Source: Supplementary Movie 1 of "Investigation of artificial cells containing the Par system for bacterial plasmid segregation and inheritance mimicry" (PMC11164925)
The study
The authors purify parts of the bacterial ParMRC plasmid-partitioning system (ParM, an actin-like ATPase; ParR, an adapter protein; parC, a centromere-like DNA site) and put them into cell-sized lipid compartments to build artificial cells. There are no living cells in this movie.

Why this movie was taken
It is part of the basic description of how ParM behaves with ATP in a closed compartment, before work in giant vesicles. Buffer with ParM (9.6 µM) and ATP (1 mM) was vortexed into mineral oil containing the lipid POPC, giving water droplets coated with lipid. ParM carries the dye Cy3 and is shown in red. The green dotted circle was drawn by the authors to mark the droplet; it is not a fluorescent signal. Confocal images, one panel, 5 frames; no clock is printed. The text gives 0 to 172 s for this series; the times of the frames in between are not stated. Scale bar 20 µm, taken from the matching figure.

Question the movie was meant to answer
How does the ParM signal inside the droplet behave over time in the presence of ATP?

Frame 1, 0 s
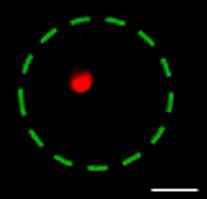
The system is a minimal, cell-free piece of a plasmid-segregation machine: Cy3-labelled ParM and ATP sealed in a water droplet whose POPC monolayer faces the surrounding oil. In bacteria, ParM binds ATP and assembles into actin-like filaments. Hydrolysis makes those filaments dynamically unstable, so they grow and then collapse unless ParR bound to parC stabilises their ends; paired filaments then push plasmid copies apart. Neither ParR nor parC is listed here, so the experiment asks what ParM does with ATP alone in a closed space. At 9.6 µM, ParM is above the few-micromolar concentration at which it polymerises with ATP in other in vitro work.

At the start, the detectable ParM is concentrated in one compact, slightly lopsided body about 9 µm across, lying off-centre in a droplet roughly 60 µm wide and well clear of the marked boundary. That is far too broad to be a single filament. It is probably a dense mass of short or bundled filaments, although an aggregate of labelled protein would look similar, and no filaments are resolved. The rest of the lumen looks dark, but dilute monomers and single filaments could fall below the display threshold, so this does not show that all the ParM is in the body.

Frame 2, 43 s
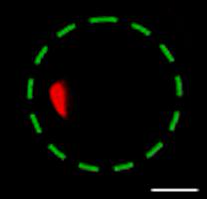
The ParM assembly is not a fixed lump: within 43 s it has both changed shape and moved. The rounded body is now a wedge about 16 µm long and 7 µm wide, tapering to a point at one end. Its visible area rises only modestly, so most of the change looks like rearrangement rather than new material.

One possibility is that ParM filaments are lengthening and aligning side by side, since the 7 µm gain is within reach of ParM elongation rates measured in vitro. A solid mass turning in three dimensions would also show a longer profile in a confocal slice, and no filaments are resolved to decide between them.

The body has also shifted about 14 µm relative to the marked droplet, from well inside the lumen to about 8 µm from the boundary. With no ParR–parC cargo listed, directed pushing is unlikely; flow, settling or droplet rotation probably carried it. The remaining gap gives no evidence that ParM binds the POPC interface.

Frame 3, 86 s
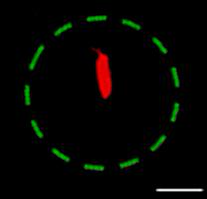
The ParM assembly now looks more like a bundle of filaments than an amorphous clump. The wedge has become a spindle about 19 µm long and 5–6 µm wide, slimmer than the wedge at its broadest, and a faint, kinked strand reaches another 4–5 µm from one end. The strand's dimness suggests it contains far fewer filaments than the body, so it is probably a thin bundle that grew out, splayed off or came into focus. Single filaments are still not resolved.

The visible area has grown by roughly a third, all of it through length, so continued ATP-driven assembly and side-by-side alignment now seem more likely than at 43 s. Turning within the confocal slice could still contribute, and the saturated signal cannot measure ParM mass.

The whole body has moved about 20 µm back toward the droplet's middle, with no end touching the marked boundary. It is therefore not anchored to the POPC interface or pushing on it in this plane, and drift or flow probably carried it.

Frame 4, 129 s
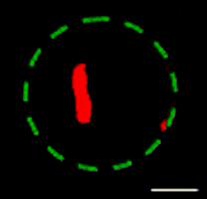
The ParM bundle makes its largest gain here: its visible section grows by roughly two thirds in area. It lengthens to about 25 µm, up from 19–20 µm, and thickens from 5–6 to 6–7 µm. That fits filaments extending, or joining end to end, while more filaments pack alongside, though tilting into the confocal plane could add to it. The ParM signal is also brighter and nearer saturation, which could by itself explain the thickening but not the 6 µm of added length; that gain is plausible for ParM elongation with ATP over 43 s. The body now bends gently and has blunt ends, as a bundle might, but one frame cannot show whether the bend is flexible or fixed.

The faint strand is gone; it may have been absorbed, depolymerised or left focus, so its loss alone does not show dynamic instability. A second ParM patch, about 5 µm long, has appeared beside the marked boundary, some 30 µm from the main bundle. It probably assembled separately or drifted into the plane, and one frame cannot show whether it binds POPC. The main bundle has shifted about 11 µm without touching the boundary.

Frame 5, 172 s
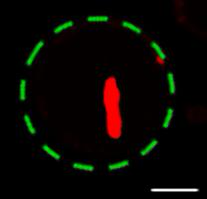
ParM elongation in the main bundle has apparently slowed or reached a balance with loss. The bundle is about 26 µm long, at most 1 µm more than at 129 s and within measuring error, and it keeps its 6–7 µm width, section area and gentle bend. Free ParM may be nearing its critical concentration, or the bundle may already have been lying fully in the focal plane, making earlier growth look faster. The bundle shows no collapse, though ParR-parC is absent. Individual filaments may still turn over, while side-by-side packing probably stabilises the whole.

Not all the detectable ParM is in the bundle. A faint, even signal now fills the lumen above the level of the oil, and weak traces follow parts of the boundary. Neighbouring droplets become visible too, so a more sensitive display probably reveals dilute ParM that was present earlier, rather than ParM newly released.

The bundle has moved roughly 15 µm across the droplet's centre to the other side, with almost no turning. A slightly smaller ParM patch lies at the boundary about 27 µm from the earlier one. If it is the same patch, it slid along the edge independently, since in-plane rotation of the droplet contents as one would have turned the bundle by about 50°; it could equally be a different patch. Neither reading shows POPC binding.

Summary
ParM is an actin-like ATPase that assembles into dynamically unstable filaments with ATP. In cells, ParR-parC stabilises filament ends, and paired filaments push plasmids apart. Here Cy3-ParM and ATP were enclosed in a POPC-coated droplet about 60 µm wide, with no ParR or parC listed.

At 0 s, detectable ParM formed one compact body about 9 µm across. It became a wedge about 16 µm long and 7 µm wide by 43 s, then a slimmer spindle of about 19 µm by 5–6 µm with a faint strand at 86 s. The largest gain came by 129 s, when the visible section grew by about two thirds into a bundle-like rod of about 25 µm by 6–7 µm. At 172 s it was about 26 µm long, so visible growth had nearly stopped. ATP-driven elongation and side-by-side packing probably explain this, although reorientation in the confocal plane and brighter display could contribute. The body wandered inside the marked circle, probably by drift, without touching the boundary. A small ParM patch appeared at the edge at 129 and 172 s, and a faint lumen signal became visible at 172 s. Intermediate times are inferred.

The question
The movie answers the question partly. With ATP present, most visible ParM signal stays concentrated and changes from a compact body (0 s) into an elongated rod (43–129 s), then lengthens little (172 s). It does not visibly collapse or line the boundary strongly, and only a very faint signal fills the lumen, seen at 172 s.

The frames at 0, 86 and 129 s best show elongation; 129 and 172 s show the near-plateau. The same paper's giant-vesicle movie shows a similar compact body becoming a rod, but there it still lengthens by about a fifth in the last interval, so the plateau may not be general. The cause is less certain: there is no ATP-free control, only one droplet is followed and in one plane, single filaments are unresolved, and saturation prevents measuring ParM mass. Filament turnover and ATP dependence therefore remain untested here.

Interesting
1. One ParM bundle dominates this plane, and it is very thick. In another reconstitution, ParM grew from parC-coated beads as bundles of more than 20 filaments (PMC6899551). Here rare nucleation, capture of smaller bundles, or partial aggregation of labelled ParM could produce one 6 µm rod without ParR-parC. Confidence is moderate because other planes are unseen. Z-stacks across many droplets and ParM concentrations, with an ATP-free control, would test it.

2. The bundle keeps nearly the same outline and gentle bend from 129 to 172 s while its position changes. The bend may be locked in by lateral packing, since thermal bending should fluctuate. Confidence is low with two frames. Faster imaging would test shape persistence, and photobleaching would show whether subunits exchange.

3. ParM patches sit at the edge at 129 and 172 s, and at 172 s a barely visible signal fills the lumen and follows parts of the boundary. Neighbouring droplets appear in the same frame, so a display change is the likeliest reason these became visible; the lumen signal is probably dilute ParM outside the bundle. The edge signal could be weak interfacial adsorption or trapped filaments. Confidence is low. Unsaturated imaging at fixed settings with a lipid dye, and droplets without ATP or with PEGylated lipid, would separate these.

